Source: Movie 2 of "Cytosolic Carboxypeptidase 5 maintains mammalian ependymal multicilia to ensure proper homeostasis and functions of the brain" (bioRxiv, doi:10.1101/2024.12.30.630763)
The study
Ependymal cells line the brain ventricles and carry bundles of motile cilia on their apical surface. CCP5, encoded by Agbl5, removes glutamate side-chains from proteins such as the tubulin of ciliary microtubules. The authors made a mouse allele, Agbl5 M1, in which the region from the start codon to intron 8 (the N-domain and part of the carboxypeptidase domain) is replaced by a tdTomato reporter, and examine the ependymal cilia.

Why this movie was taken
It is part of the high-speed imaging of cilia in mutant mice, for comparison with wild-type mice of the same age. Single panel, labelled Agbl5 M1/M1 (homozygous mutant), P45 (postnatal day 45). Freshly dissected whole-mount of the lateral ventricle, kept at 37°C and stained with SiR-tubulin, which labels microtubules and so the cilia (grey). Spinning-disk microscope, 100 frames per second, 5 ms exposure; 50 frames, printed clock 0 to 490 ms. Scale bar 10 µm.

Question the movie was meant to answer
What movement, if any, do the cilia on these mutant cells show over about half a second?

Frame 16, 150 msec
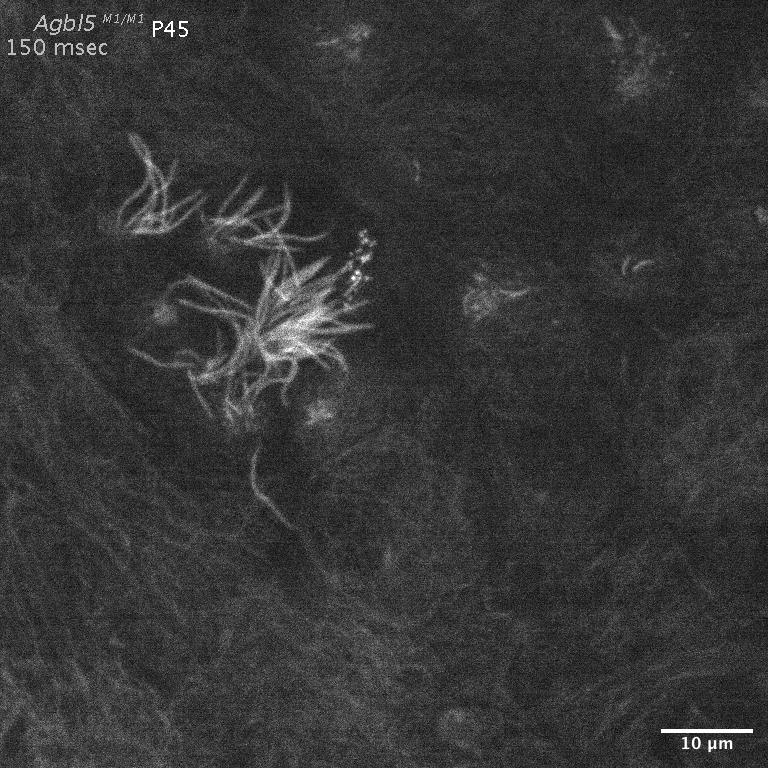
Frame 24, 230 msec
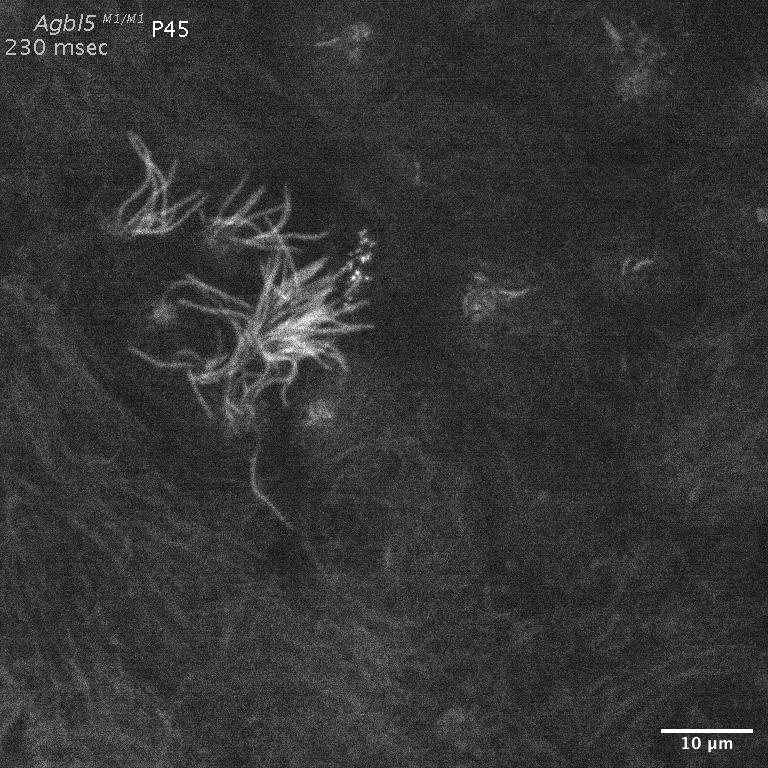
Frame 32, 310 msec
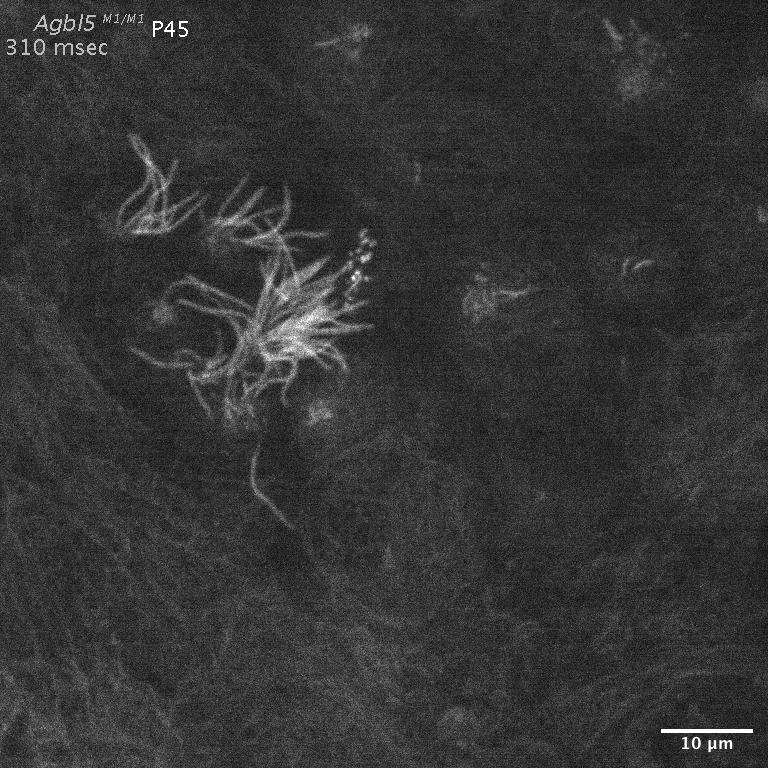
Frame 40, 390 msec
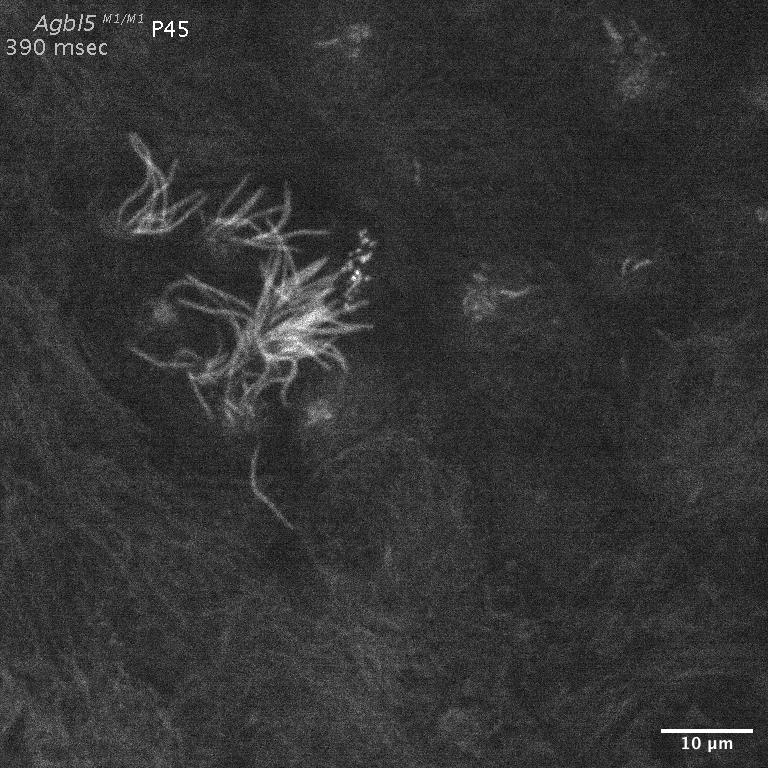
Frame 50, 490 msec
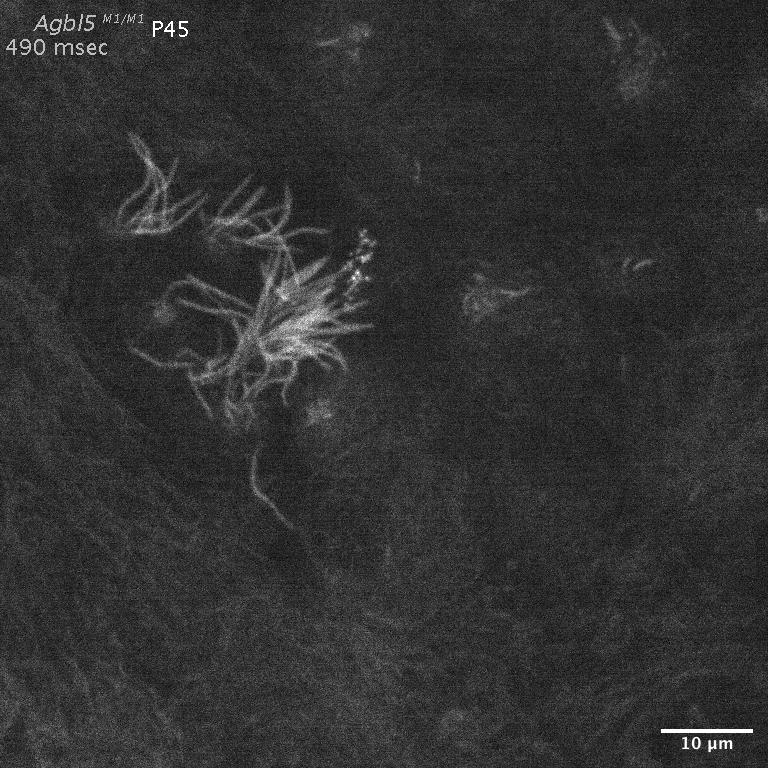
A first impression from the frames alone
One cilium inverts its bow through straight while its tip barely moves, possibly a slow roll of a bent axoneme. Seen: the cilium starts bowed toward the main tuft, looks straight near 300 ms and ends bowed the opposite way. The kymograph shows about 1.2 µm of smooth one-way displacement at mid-length, while the tip appears to stay close to its starting position. Established: an ordinary planar stroke should carry the tip furthest. In other work, some axonemes with central-pair defects rotate rather than beat. Inference: a cilium with a fixed bend that turns half-way about its own chord would project exactly this sequence, including a straight mid-phase, without any new bend forming. A pinned tip with the shaft flipping across, or weak dynein bending, would also fit. The roll would make this a different defect from a weak stroke.

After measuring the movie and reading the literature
A slow bend travels along one mutant cilium
In one mutant brain-lining cell whose cilia look almost still, a single cilium slowly swaps its bow from one side to the other by passing through an S-shape, which looks more like one very slow beat than a bent rod rolling over, although a corkscrew-shaped rod rolling is not ruled out.

Ependymal cells of Agbl5 M1/M1 mice keep some cilia at P45, and Movie 2 was shown as the case where they hardly beat. Three cilia change position detectably, and one of these three reverses its bow. Everything below rests on that one cilium and one half-stroke.

Three needed tests could not be made: depth was not recorded, the base is hidden under crossing cilia, and the movie ends before a full cycle. A fourth came out against me: the one Movie 3 cilium I traced swings but does not reverse its bow, and is overlapped by another.

The reversal itself is real. The mid-shaft shifts 1.13 µm one way, both ends of the traced segment about a third of that, while the field drifts by no more than 0.1 px. The reported straight phase is wrong. Halfway through, the shaft is S-shaped: near the base it has the new bow, further out the old one, and unsmoothed averages agree. The border moves outward at about 6.6 µm/s, as in a bend passing from base to tip.

A shaft with one planar bend rolling about its chord would have to become straight; it does not. A rigid corkscrew shaft could mimic the traces, and an explicit fit did so. It would need a 0.46 µm swing in depth. The middle stayed equally bright to a few per cent, which rejects that swing for optical sections of 1.2 µm or thinner but not for 2 µm or thicker. The chord lengthened as the bow flattened, which favours bending; a small rise in width at mid-phase and a growing visible arc are loose ends. The proximal shaft shifts slightly the other way, so passive pivoting at the crossing also stays open. I put a slow in-plane beat at 65%, passive bending at 19%, a corkscrew roll at 14%. What drives it, and any link to glutamylation, is untested.

The paper already says that most remnant cilia hardly move and others beat much slower with a largely normal stroke, with mutant rates of about 0 to 8 per second in Fig. 3H. Fig. 3G shows only 0-40 ms of this field. The other supplements add no motion analysis. Rotary and wavy ependymal motion is known in Rsph4a mutants, weak beating in Cfap53 and Dnah9 mutants. What remains new is a shape detail of one cilium. Several seconds of two-plane imaging would settle it.

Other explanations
1. Roll of a shaft with a fixed planar bend (about 0.01): requires a straight mid-phase; excluded by the S-shape in two separate traces.
2. Roll of a rigid, non-planar (helical) shaft (about 0.14): fits the traces equally well (0.096 px rms, turn of 133 degrees), with many free parameters, and needs a 0.46 µm depth swing and a 0.12 µm fall in projected length. The intensity record rejects that swing if the optical section is 1.2 µm FWHM or thinner (best chi2 over all focus offsets 25 or more, against 7.3 for constant), is marginal at 1.5 µm (12.2) and cannot reject it at 2 µm or more (6.6, as good as constant). Section thickness was not calibrated. Arc and chord grow rather than shrink. The 8% mid-phase rise in width (1.8 to 1.95 px) goes in favour of roll, though smoothing accounts for part.
3. Passive bending driven by a hidden proximal segment, a pivot at the crossing near x=283, or fluid (about 0.19). For: hidden base and opposite proximal shift. Against: only two other cilia shift, by at most about 0.35 µm, so bulk flow is unlikely.
4. Artefact such as drift, bleaching or repeated frames (under 0.01).

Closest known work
Nearest: the source preprint 10.1101/2024.12.30.630763 (passages read): slow residual beating, same mutant, same age, same field. Left as new: only the shape sequence of one cilium.
PMC7147805 (opened): Rsph4a-null mouse ependymal cilia show irregular motion with rotation and wavy movement; this is the rotary alternative.
PMC7817014 (opened): Cfap53-null ependymal cilia keep motility with smaller angle and a rigid proximal part; Dnah9-null also reduced; a weak beat from other genes.
PMC13279043 (opened): Chlamydomonas ccp5 mutant; single ccp mutants swim slightly slower; no slow single-cilium bend in the passages read.
PMC6249098 (abstract only): reverse bends arise by switching active sliding to the other side of the axoneme, with propagation along it; the ordinary mechanism this resembles.

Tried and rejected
Planar-bend roll: rejected by the S-shaped mid-phase, smoothed and unsmoothed. Helical roll: fits shape; the focus test rejects it only for sections of 1.2 µm or thinner. Arc-length conservation: not decisive, the visible end fades and arc varies by 0.1-0.2 µm. Width: rises about 8% at mid-phase, ambiguous. Base tracing through the crossing failed. Tracking of two other moving cilia and static controls was noisy, one control hopping between filaments, so used only as a bound. Movie 3 repeat: the traced cilium did not reverse its bow and was overlapped, so my first, by-eye claim of a repeat is withdrawn.

